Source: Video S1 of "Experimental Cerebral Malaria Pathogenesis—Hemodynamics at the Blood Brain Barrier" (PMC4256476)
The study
The authors use intravital confocal microscopy through a craniotomy to film small vessels in the brain cortex of living, anaesthetised young CBA/CaJ mice. They compare mice infected with Plasmodium berghei ANKA (PbA), which develop experimental cerebral malaria, with mice infected with P. yoelii 17XL, which reach very high parasite loads without neurological signs, and with uninfected mice.

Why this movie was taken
It is part of the description of blood flow in the different groups. It shows cortical postcapillary venules in a PbA-infected mouse with signs of cerebral malaria. Evans blue (red), injected intravenously, marks the blood plasma and so the vessel lumen. Blood cells are unstained and look dark: leukocytes as dark circles, cells carried in the bloodstream as dark streaks, distorted because the scan is slow relative to the flow. Single panel, 71 frames, printed clock from 0.00 to 114.10 s (about 1.6 s per frame). Scale bar 20 µm.

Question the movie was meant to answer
How do the different blood cells behave in the venule, and how are they and the dye distributed?

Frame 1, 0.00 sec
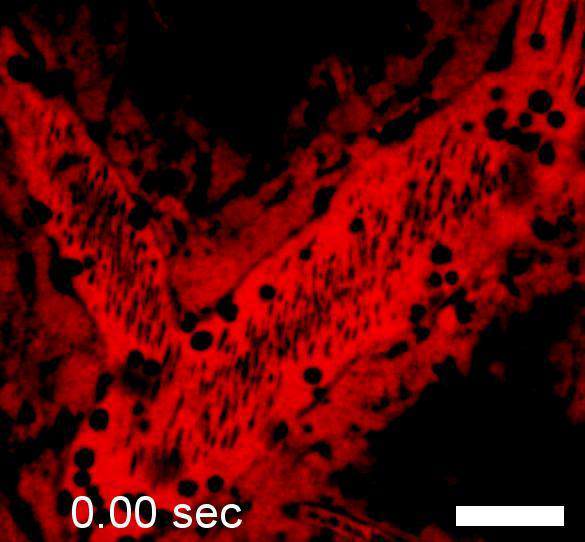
These are postcapillary venules in the cortex of a living mouse with cerebral malaria, with two limbs meeting at a junction. Such venules collect blood from capillaries, and they are also where leukocytes usually roll, adhere and leave the blood. Endothelial tight junctions, supported by basement membrane, pericytes and astrocyte endfeet, normally keep plasma albumin, and the Evans blue bound to it, out of the brain. The movie tests whether blood still flows, which cells stay on the wall and where the dye lies.

Blood is evidently still moving: unstained cells, presumably mostly red cells, smear into streaks along the middle of both limbs, leaving a plasma-rich margin. Round, undistorted leukocytes sit mainly along the walls, at the junction and in a cluster in the upper part of the broader limb. Their sharp outlines suggest arrest or slow rolling, which later frames must separate. Smaller discs may be leukocytes cut off-centre, platelets or red cells.

The barrier already seems compromised. Outside the thin dark wall, weaker, patchy dye forms a sleeve around the venules and outlines dark cells or processes, while tissue farther away stays dark. This probably reflects plasma in the perivascular space, perhaps with dye uptake by perivascular cells; one frame cannot show whether leakage continues.

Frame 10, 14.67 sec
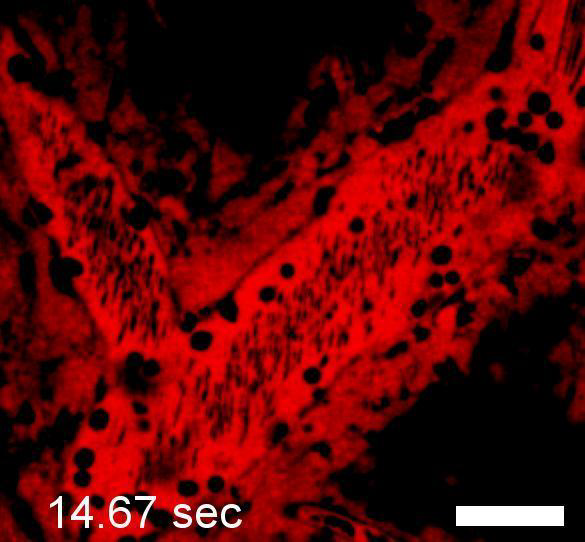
Most wall-associated leukocytes are firmly attached: the large cell at the junction, its neighbours and the upper cluster hold their places for nearly 15 s while streaked cells keep passing. This favours arrest over slow rolling for them, although adhesion is commonly scored only after about 30 s (PMC4102563).

A smaller round cell behaves differently. It barely advances along the upper wall of the broad limb for about 5 s, then moves at roughly 2 µm/s until it draws beside an attached leukocyte at 8.15 s. There it edges past at about 0.5 µm/s, leaves at nearly 3 µm/s and by 14.67 s is gone, carried off or out of focus. A second follows at about 7 and then 4 µm/s. They are probably rolling leukocytes held by short-lived bonds, likely selectin- or integrin-based, while arrested cells would need stronger integrin binding to ICAM-1 or VCAM-1. Their movement suggests that blood in this limb drains toward the junction.

The perivascular dye does not obviously advance, but it is about 4% brighter than at the start, and its faint outer rim about 12%, against 1% in the lumen. That could be slow leakage or a small focus or gain drift.

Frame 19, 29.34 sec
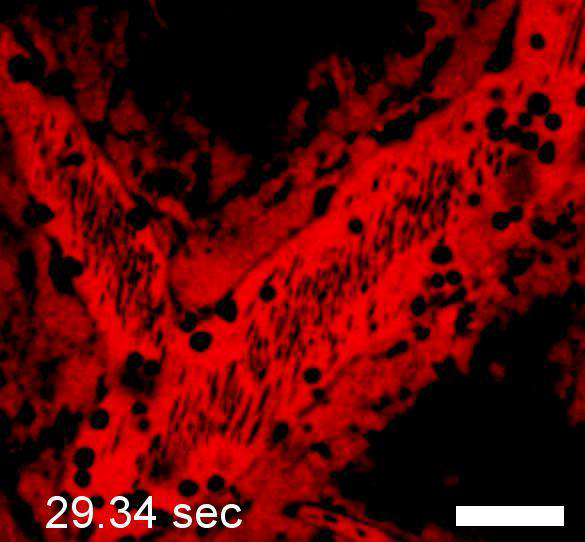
The inflamed endothelium keeps sorting leukocytes into those it holds and those it lets pass. The junction cell, its neighbours, the cluster upstream and the trio along the lower wall of the broad limb have hardly moved. Many have now held for about 29 s, close to the usual 30 s criterion for firm adhesion, presumably on sustained integrin bonds.

The follower seen earlier reaches the attached leukocyte on the upper wall, slips past and is gone by 17.93 s. Another takes the same route, quick as far as a small stationary cell midway along and then about 3 µm/s; it touches the attached leukocyte at 26.08 s and is gone by 29.34 s. This repeated direction strengthens the case for drainage toward the junction; contact alone does not capture a roller.

On the opposite wall, a leukocyte appears by 24.45 s, moves only about 2.5 µm by 29.34 s and is joined by a second. They may be slowing before arrest, though slow rolling remains possible.

Streaked cells still fill the core, so adhesion narrows the lumen without blocking it. The perivascular dye keeps brightening slightly, now about 8% above the start, so leakage may be continuing.

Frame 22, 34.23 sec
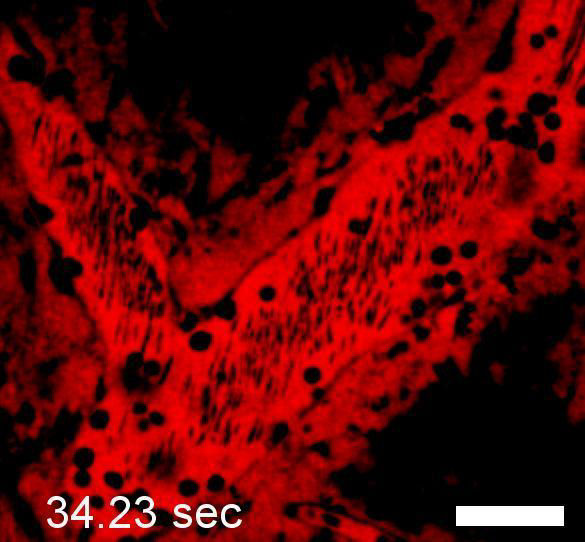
The newcomer on the lower wall of the broad limb now looks like a roller rather than a cell about to arrest, so the earlier suggestion of slowing before adhesion weakens. One leukocyte of that pair appears to travel about 8 µm toward the junction, at roughly 1–2 µm/s, slowing as it nears the large attached cell; its partner drops out of view by 30.97 s, so which one remains is uncertain. Short-lived adhesive bonds probably form and break as it rolls.

On the opposite side, another leukocyte passes the upstream cluster at about 5 µm/s, slows to about 3 µm/s and ends beside a small stationary cell. Perhaps it meets more adhesive endothelium or slower flow there. Beyond the junction, a further cell advances at about 4 µm/s, supporting a shared outflow.

The junction cell and main clusters have held for over 34 s, meeting the usual adhesion criterion, while streaked cells keep passing. The perivascular dye continues its slow brightening.

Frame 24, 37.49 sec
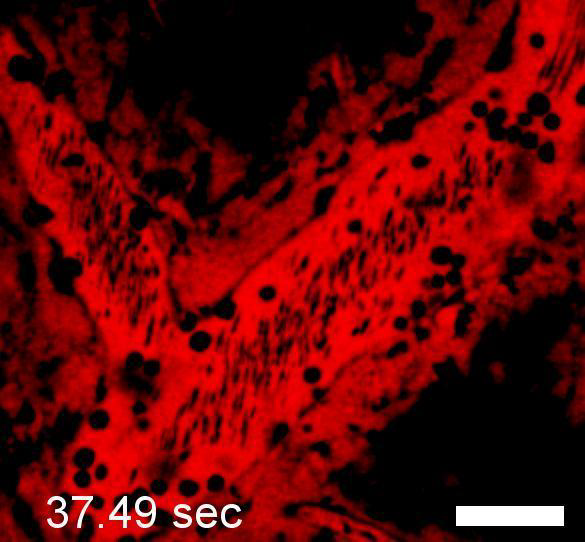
The venule wall is releasing, slowing and perhaps catching leukocytes. The cell that had reached a small stationary cell just past the upstream cluster did not stop there: it rolls on along the upper wall of the broad limb, covering about 10 µm at a steady 3 µm/s. Another appears to follow at about 5 µm/s beside the cluster. This repeated slowing is probably local, from faster flow squeezed past the attached cells or from stickier endothelium downstream.

On the opposite wall, the roller drops from about 1.3 to 0.4 µm/s and comes up against the large attached leukocyte. It may be physically blocked, or its integrins may be engaging; one near-pause cannot establish arrest. Farther down the same wall, a leukocyte settles beside two attached cells by 35.86 s and has not moved by 37.49 s, too recently to call it adherent.

Past the junction, one cell of a small group leaves while its two neighbours hold, so cells there also differ in attachment. The main adherent cells have now held for over 37 s, streaked cells still pass, and the perivascular dye is about 11% brighter than at the start.

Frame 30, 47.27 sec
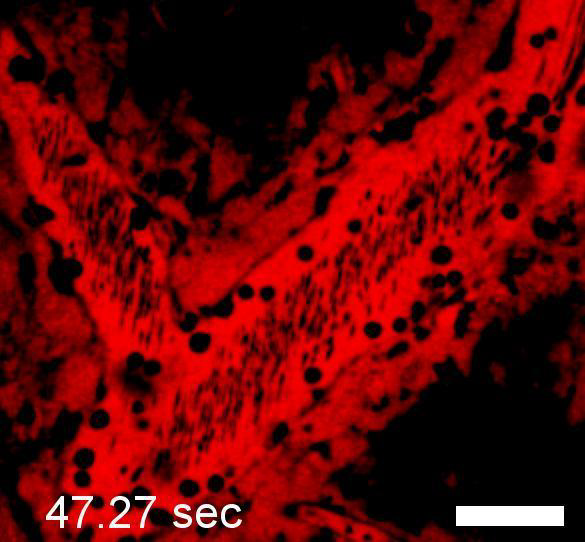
The venule wall catches leukocytes briefly and lets them go. The roller that had come up against the large attached leukocyte was not arresting, as it leaves within 1.6 s. Probably the same cell reappears farther down the lower wall by 40.75 s, slows from about 2 to 0.4 µm/s against the leukocyte that settled there at 35.86 s, then moves on at about 2 µm/s by 47.27 s. Short-lived bonds, contact with the attached cell or a brief obstruction could each explain the pause. That settled leukocyte has itself not moved for over 11 s.

On the opposite wall, two leukocytes pass a second small stationary cell, midway along the limb, at about 6–7 µm/s and drop to about 3 µm/s just beyond it. The earlier "steady 3 µm/s" was therefore only a phase. Slowing at one place suggests a local cause, perhaps denser adhesion molecules or slower near-wall flow. The leader then slips past another attached cell toward the junction.

New leukocytes appear upstream while the main adherent cells have held for over 47 s. Streaked cells still pass, and the perivascular dye is about 15% brighter than at the start.

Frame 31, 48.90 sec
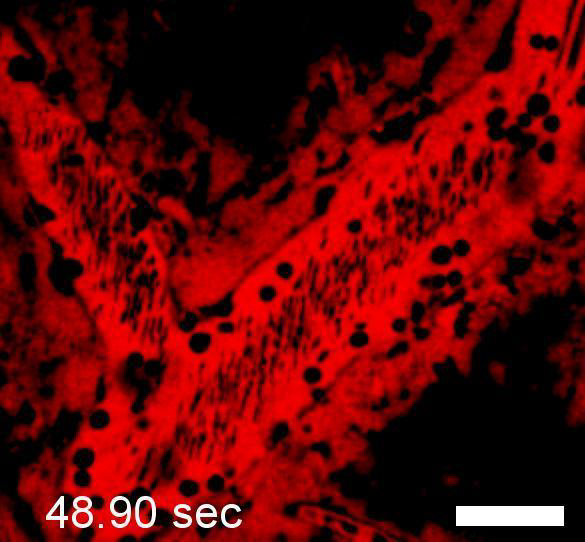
The venule wall keeps passing leukocytes downstream between the ones it holds. In the broad limb, the lower-wall roller that paused at the trio moves on toward the junction at about 1.8 µm/s, so its release persists. Behind it, a leukocyte now sits against the upstream side of the large attached cell. It is probably the one that was about 11 µm upstream, which would mean it arrived at about 7 µm/s. The earlier roller came up against this same cell and then left, so contact alone does not show capture. The attached cell may simply obstruct the near-wall path, or its neighbourhood may be more adhesive.

On the opposite wall, the follower keeps to about 3 µm/s and closes on an attached leukocyte that does not move. The leader is probably the partial profile now beside the junction cell, having moved at about 4–5 µm/s, though its changed outline leaves its identity uncertain.

The main adherent cells have held for nearly 49 s and streaked cells still fill the core. The perivascular dye shows no step over this single interval.

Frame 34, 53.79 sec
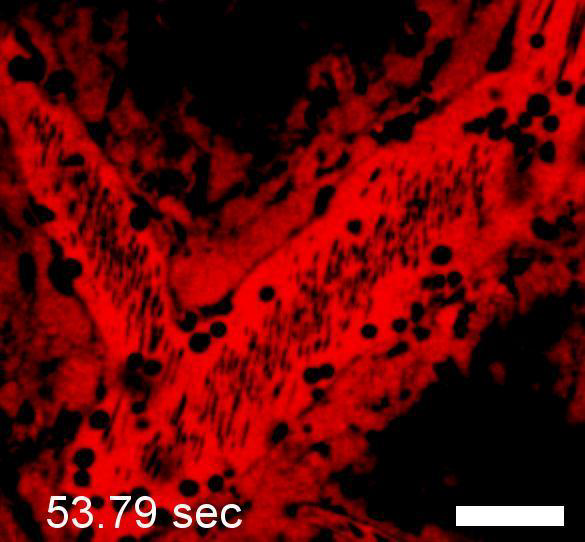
The attached leukocytes seem to act as waypoints that delay rolling neighbours without necessarily capturing them. On the upper wall of the broad limb, the follower slows from about 2.4 to 1 µm/s while passing the stationary cell, then probably jumps about 11 µm to the junction cell within 1.6 s. This looks like a few adhesive bonds gripping and then letting go, although brief steric obstruction could do the same.

On the opposite wall, the cell that had pressed against the large attached leukocyte leaves by 50.53 s, again showing that contact is not capture. It probably reappears beside the trio by 52.16 s and continues at about 3 µm/s. The roller ahead slows from about 2 to 0.8 µm/s against another stationary cell; whether it will arrest is open. In contrast, the leukocyte that joined the trio at 35.86 s still holds, and a dim profile beside the small pair near the large cell turns sharp, having settled or moved into focus.

Upstream, one of two paired leukocytes detaches and probably reaches the cluster, while its partner holds. The main adherent cells have now held for nearly 54 s, streaked cells still pass, and the perivascular dye is about 17% brighter than at the start.

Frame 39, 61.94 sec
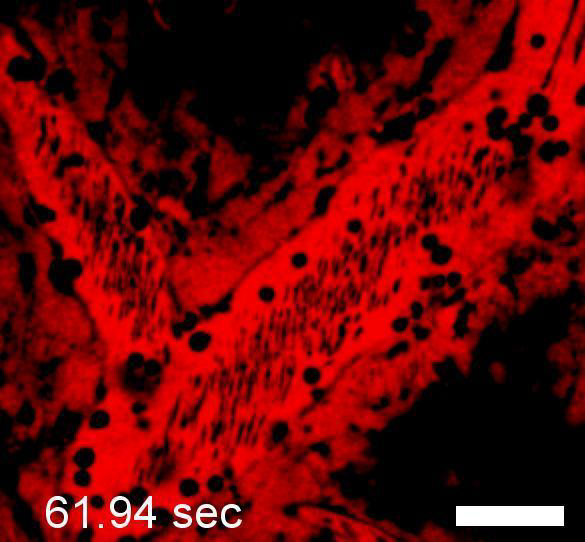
Rolling leukocytes keep escaping from sites that delay them, and the slow zone on the upper wall of the broad limb now has a third example. A newcomer covers the stretch up to the small stationary cell at about 5.5 µm/s, passes it at 6–7 µm/s, then drops to about 2 µm/s just beyond. This repeats the earlier pattern and favours a persistent local cause, whether denser adhesion molecules or slower near-wall flow, over a peculiarity of one cell.

On the opposite wall, the question of arrest is answered: only one of the two touching leukocytes remains by 55.42 s, so one let go, although they could have swapped places. The roller behind advances at about 2 µm/s and is gone by 57.05 s, apparently without being captured. Another leukocyte has just reached the large attached cell. The one that joined the trio at 35.86 s has stayed for 26 s and may be arresting.

In the narrower limb, a leukocyte appears at 60.31 s and is probably the profile beside the junction neighbours by 61.94 s, suggesting drainage toward the junction there too.

The main adherent cells have held for nearly 62 s. Streaked cells still pass, and the perivascular dye is about 19% brighter than at the start.

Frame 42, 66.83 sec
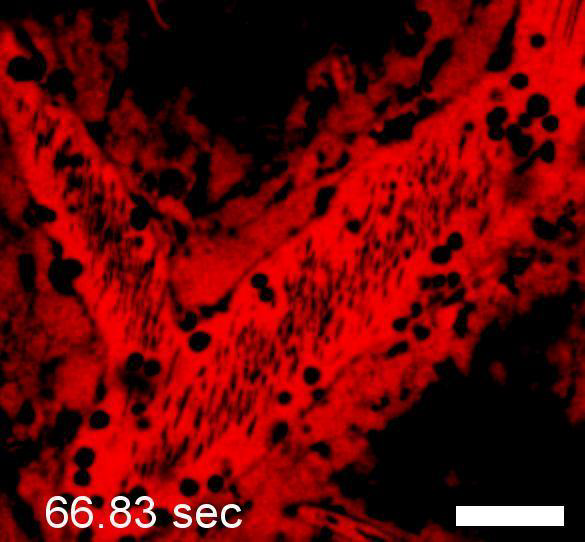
The inflamed wall has now added an adherent leukocyte: the one that settled in the lower-wall trio at 35.86 s has kept its place for 31 s, passing the 30 s criterion, while most of its neighbours in the flow were only delayed.

On the upper wall of the broad limb, the newest roller keeps to about 2.2 µm/s until it draws alongside an attached leukocyte at 65.20 s, then drops to about 0.7 µm/s. The previous roller slowed at this same cell, so this now looks like a local braking point, though close contact, stickier endothelium or sheltered flow could each explain it. Whether the roller will be held is open.

On the opposite wall, the leukocyte touching the large attached cell is gone by 63.57 s. Another approaches at about 5.5 µm/s and rests against that cell's upstream side by 66.83 s, so turnover there continues.

An oval, probably fast-moving leukocyte appears beside the junction neighbours only at 63.57 s. In the upstream cluster, one of a touching pair loses its partner by 66.83 s, and a smeared profile nearby may be the released cell.

The main adherent cells have held for nearly 67 s, streaked cells still pass, and the perivascular dye is about 20% brighter than at the start.

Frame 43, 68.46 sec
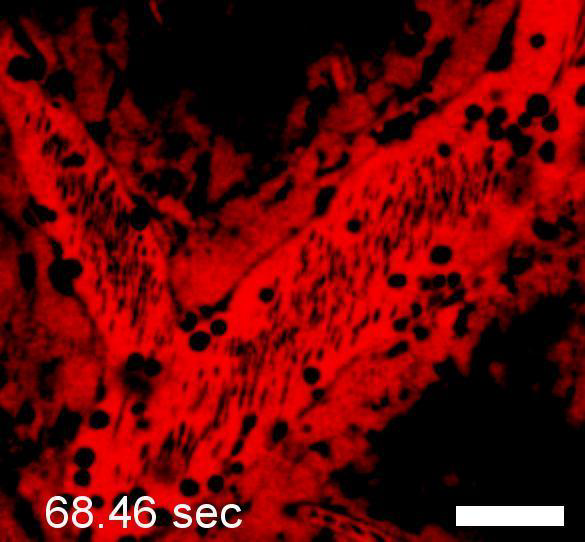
The venule wall lets go of two delayed leukocytes within one 1.6 s interval, so neither pause led to arrest. On the upper wall of the broad limb, the roller that had slowed to about 0.7 µm/s beside the attached leukocyte is gone from there, and a matching cell now sits against the junction cell, about 11 µm on. That implies about 7 µm/s and repeats the earlier follower's slow-then-jump, as if a few strained bonds fail and near-wall flow sweeps the cell to the next obstacle.

On the opposite wall, the leukocyte resting against the large attached cell also leaves, and is probably the one about 13 µm downstream, implying about 8 µm/s. Farther along, a roller disappears, and an elongated profile nearby may be the same cell moving faster.

Upstream, another leukocyte probably covers about 10 µm to reach the cluster's edge, renewing the supply. The main adherent cells have held for over 68 s, streaked cells still pass, and the perivascular dye changes little over this single interval.

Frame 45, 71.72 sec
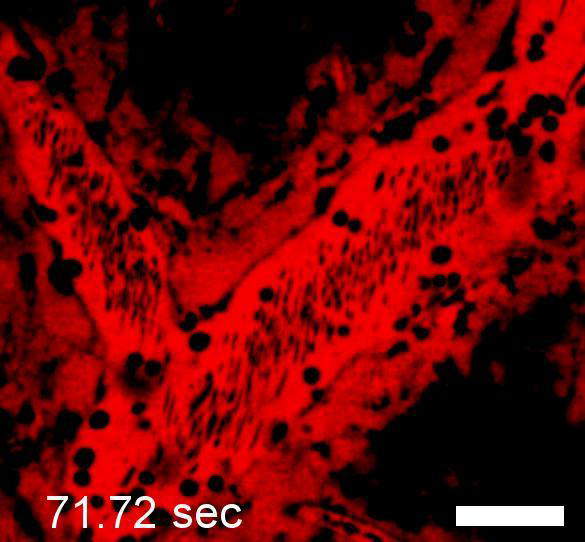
The junction cell proves to be another delay rather than a trap. The leukocyte that had reached it edges about 2 µm farther by 70.09 s, pressed between the attached cell and the wall, and is gone by 71.72 s, probably swept off as its few bonds failed.

On the upper wall of the broad limb, a roller travels at about 7 µm/s and ends alongside the small stationary cell, just short of where earlier rollers slowed. Its follower leaves a small stationary partner near the cluster and slows from about 4 to 1.6 µm/s well before reaching that site. Slowing is therefore not confined to one spot; patchy adhesiveness or near-wall flow that varies over time could explain it.

Upstream, leukocytes gather around a stationary cell, and another meets the cluster's edge at about 2 µm/s, too recently to call captured. The main adherent cells have held for nearly 72 s, streaked cells still pass, and the perivascular dye is about 23% brighter than at the start.

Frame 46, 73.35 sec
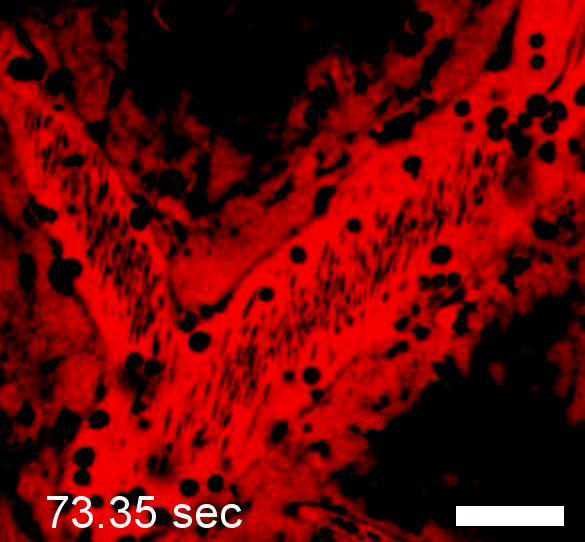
The venule wall's hold on rolling leukocytes varies over time as well as from place to place. On the upper wall of the broad limb, the roller that had come alongside the small stationary cell leaves it and covers about 11 µm at roughly 6.5 µm/s, crossing the stretch where earlier rollers dropped to 2–3 µm/s. The persistent slow zone proposed earlier is therefore not obligatory; chance bond formation, differences between leukocytes or fluctuating flow probably contribute.

Its follower speeds up from about 1.6 to 4 µm/s, so its slowing was not the start of arrest. A small dark projection on it could be a tether, or simply a touching platelet or red cell. Behind it, a round leukocyte beside the small stationary partner is probably the elongated profile seen upstream, having advanced at about 3.6 µm/s.

Near the opposite wall, a small cell now beside an attached leukocyte may have travelled about 13 µm, at 8 µm/s. The main adherent cells have held for over 73 s, streaked cells still pass, and the perivascular dye shows no step over this single interval.

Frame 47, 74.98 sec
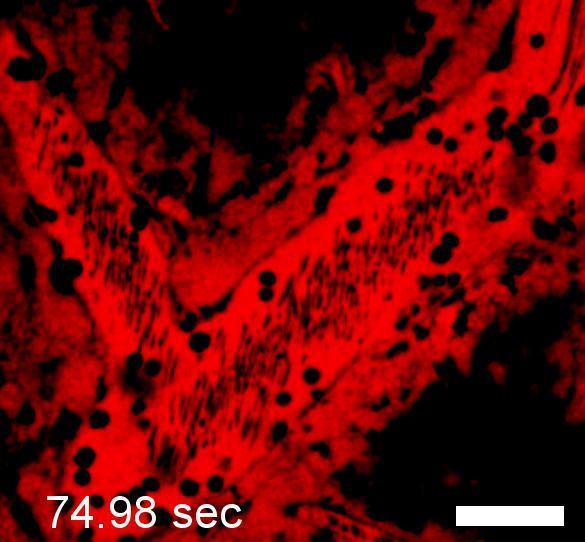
The attached leukocyte on the upper wall of the broad limb again has a roller beside it. The leader slows from about 6.5 to 4.4 µm/s and now touches that cell, where earlier rollers were delayed and then released, so the contact cannot yet be called capture. Its follower holds about 4 µm/s and has lost its small projection, which fits a detached platelet or red cell, or a broken tether. Behind it, two leukocytes now travel close together; one is probably the cell released beside the small partner, moving at about 4.5 µm/s.

On the opposite wall, the small cell leaves its attached neighbour at about 2.7 µm/s, so that pause was also temporary. Another leukocyte already rests against the upstream side of the large attached cell, with an oval one approaching.

Upstream, one member of a pair and one cell in the cluster disappear, perhaps feeding this traffic. The main adherent cells have held for nearly 75 s, streaked cells still pass, and the perivascular dye remains about 23% brighter than at the start.

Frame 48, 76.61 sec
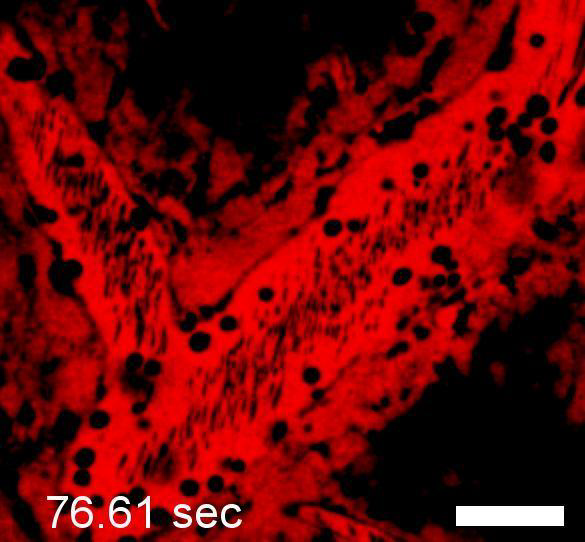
The venule wall releases another delayed leukocyte, so contact with the attached cell on the upper wall of the broad limb was again not capture. The leader leaves it and probably covers about 11 µm in 1.6 s, at roughly 7 µm/s, stopping short of the junction cell. A few strained bonds giving way would explain this third slow-then-jump.

Its follower speeds up from about 4 to 7.5 µm/s and slips past the small stationary cell, as earlier rollers did. The two leukocytes behind have spread apart, one with a small dark body touching it, perhaps a platelet or red cell. Their changed spacing, and possibly order, suggests that neighbours are held to different degrees.

On the opposite wall, the cell resting against the large attached leukocyte has left. An oval leukocyte now lies about 11 µm downstream; it could be that cell, at about 7 µm/s, or the approaching oval one moving faster. In the trio beyond, a leukocyte attached since the start has shrunk gradually and is now only a trace. It is probably leaving the focal plane, by crawling or by crossing the wall, rather than detaching suddenly.

The main adherent cells have held for nearly 77 s and streaked cells still pass.

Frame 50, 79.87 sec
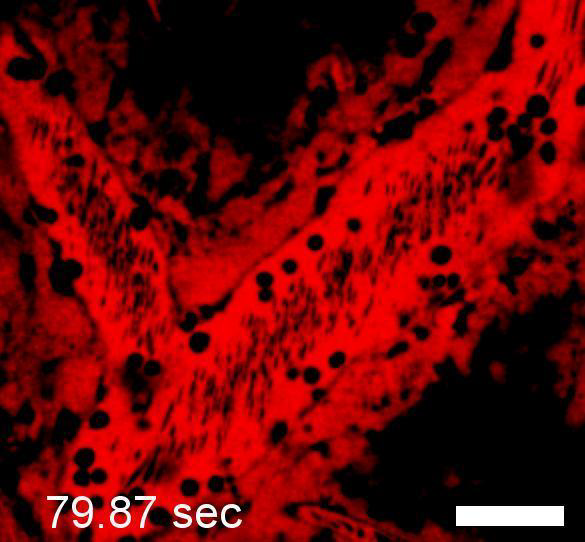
Rollers on the upper wall of the broad limb now travel as a convoy that bunches when its leader meets resistance. The roller near the junction cell is gone by 78.24 s, so it was delayed rather than held. Behind it, the next probably moves at about 7 µm/s, then drops to about 3 µm/s and ends against the familiar attached leukocyte, perhaps as new bonds form or the obstacle blocks its path. The two followers keep to about 6–8 µm/s and pass the small stationary cell without an obvious pause, closing the gap. This again argues against an obligatory slow zone there.

On the opposite wall, two leukocytes advance at about 7–8 µm/s; by 79.87 s one is just past a stationary cell and the other just upstream of it. The leukocyte that joined the trio at 35.86 s blurs after more than 40 s in place, so it too may be shifting in depth.

Beyond the junction, a newly visible leukocyte creeps at about 1 µm/s toward an attached pair, too recently to call arrested. The main adherent cells have held for nearly 80 s, streaked cells still pass, and the perivascular dye is about 24% brighter than at the start.

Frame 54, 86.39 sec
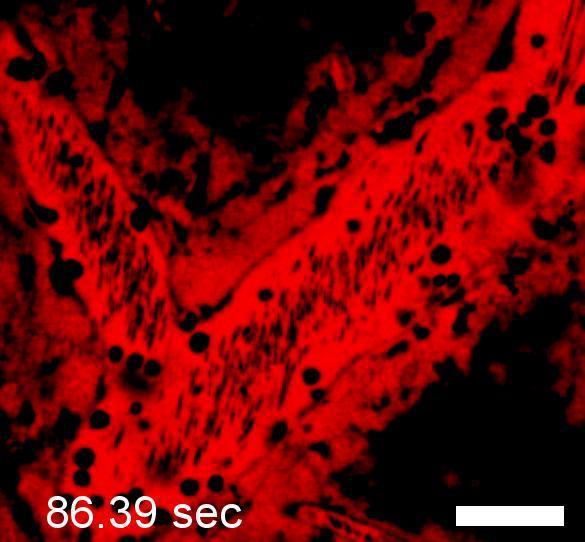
The convoy on the upper wall of the broad limb breaks up without adding an adherent cell. Its leader leaves the attached leukocyte and reaches the junction cell by 81.50 s, at about 7 µm/s, while the next closes in behind at 3–4 µm/s. By 83.13 s that second roller has probably repeated the step, replacing the leader. By 84.76 s all three are gone. Successive delays at the same two cells suggest local obstruction or stickier endothelium there, with bonds too few to hold. No new roller has followed, so supply along this wall has lapsed for the moment.

On the opposite wall, both rollers leave by 81.50 s. In the trio, a dark, angular leukocyte sharpens about 1–2 µm upstream of where the blurred cell lay. It may be that cell, spread and crawling against the flow, or a neighbour entering the focal plane. Beyond the junction, the leukocyte that was creeping toward the attached pair also goes, so it was not arresting. In the narrower limb, a leukocyte probably moves at about 3.5 µm/s to the junction neighbours, again fitting drainage toward the junction.

The main adherent cells have held for over 86 s, streaked cells still pass, and the perivascular dye is about 26% brighter than at the start.

